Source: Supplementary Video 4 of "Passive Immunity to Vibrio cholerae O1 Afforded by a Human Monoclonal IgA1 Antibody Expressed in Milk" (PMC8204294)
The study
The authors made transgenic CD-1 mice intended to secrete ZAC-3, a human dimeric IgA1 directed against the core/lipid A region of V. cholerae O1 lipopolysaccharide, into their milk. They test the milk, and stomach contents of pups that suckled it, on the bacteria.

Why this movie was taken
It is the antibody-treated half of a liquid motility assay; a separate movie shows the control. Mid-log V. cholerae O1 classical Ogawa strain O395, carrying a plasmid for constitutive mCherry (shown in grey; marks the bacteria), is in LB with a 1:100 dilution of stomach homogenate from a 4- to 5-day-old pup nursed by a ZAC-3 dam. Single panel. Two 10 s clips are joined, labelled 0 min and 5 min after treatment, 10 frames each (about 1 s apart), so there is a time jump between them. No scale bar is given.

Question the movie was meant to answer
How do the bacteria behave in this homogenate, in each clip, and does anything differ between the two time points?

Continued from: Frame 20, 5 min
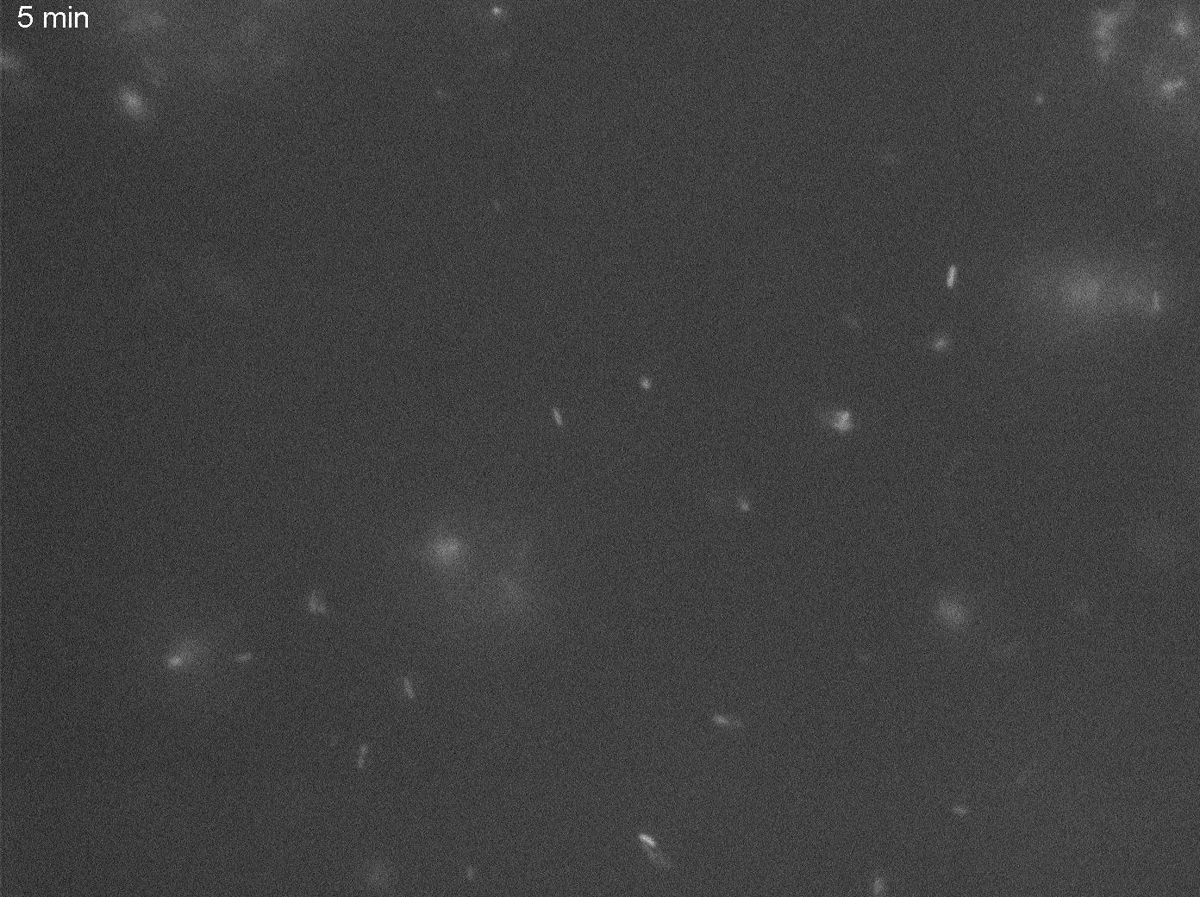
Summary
*V. cholerae* swims with one sheathed polar flagellum. In O1 strains, LPS lies on both the cell body and the sheath, so dimeric ZAC-3 could hinder the propeller or bridge neighbouring cells. In the 0 min clip, many cells are single rods that hold their place for seconds, probably attached. Blurred cells and a bright glow drift and change direction together, as fluid flow would carry them. Faint trails, up to about fifteen cell lengths long, show that a few cells are probably swimming through most of that clip. Small groups are already present.

By the 5 min clip, several attached rods remain where they were, fewer blurred single cells are visible, and a former pair-like group is a compact cluster. Two other early groups have given way to diffuse glows with bright cores. Early in that clip, faint curved streaks suggest one or two swimmers. Later, free cells mostly drift and tumble at up to a few cell lengths per second, while some held rods pivot. The clusters stay stable, and no capture is clear. Bridging by IgA during the gap is plausible, but settling or a focus change could also explain the difference.

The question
In both clips, most bacteria are stationary or carried by flow. Probable swimming is limited to faint trails: one to three in most of the first eight 0 min frames, and a few in the upper half during the first four seconds at 5 min, with one doubtful arc later. Low motility is therefore present from the first clip, and arrest is not shown to be complete. Between the clips, free cells are fewer, trails are shorter and rarer, and the mid-height group is more compact, a modest shift.

The separate control movie (homogenate without ZAC-3) looks different: long curved trails cross it throughout both clips, most densely at 5 min. Bright trails averaged about two per frame at 0 min and six at 5 min there, against fewer than one per frame in either clip here, where some of those counted are only drifting objects; the faintest trails escape this count. The control also has stuck rods, so adhesion occurs without the antibody. The contrast supports reduced motility in ZAC-3 homogenate, as ZAC-3 IgG does in other work (PMC5749738), but it is one field per condition. Cluster formation was not filmed, and one-second sampling can miss fast swimmers.

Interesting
1. Some attached rods pivot almost in place at 5 min, including one below the compact cluster and one beside the lower-left glow, which swings about 30 degrees and back. Tethering by a pole or flagellum could leave the motor working. Pivoting is fairly certain; its cause is not. Fast imaging of wild-type and motor-dead cells would separate motor rotation from Brownian turning.

2. Faint streaks suggest that a few cells still swim at 5 min. They may carry little bound antibody or simply have escaped it. Confidence is moderate. Tracking at 50 or more frames per second with labelled ZAC-3 would relate speed to bound antibody.

3. Bacteria lie in or beside diffuse glows that persist between clips, notably at the upper and right edges. In the upper right mass, a line of rods folds into a V during the 0 min clip, so cells there are probably held by something flexible. Milk or stomach material might trap cells independently of ZAC-3, or the glows might be out-of-focus bacterial clumps. Confidence is low. Z-stacks with lipid and casein stains, plus ZAC-3-depleted homogenate and purified ZAC-3, would test this.

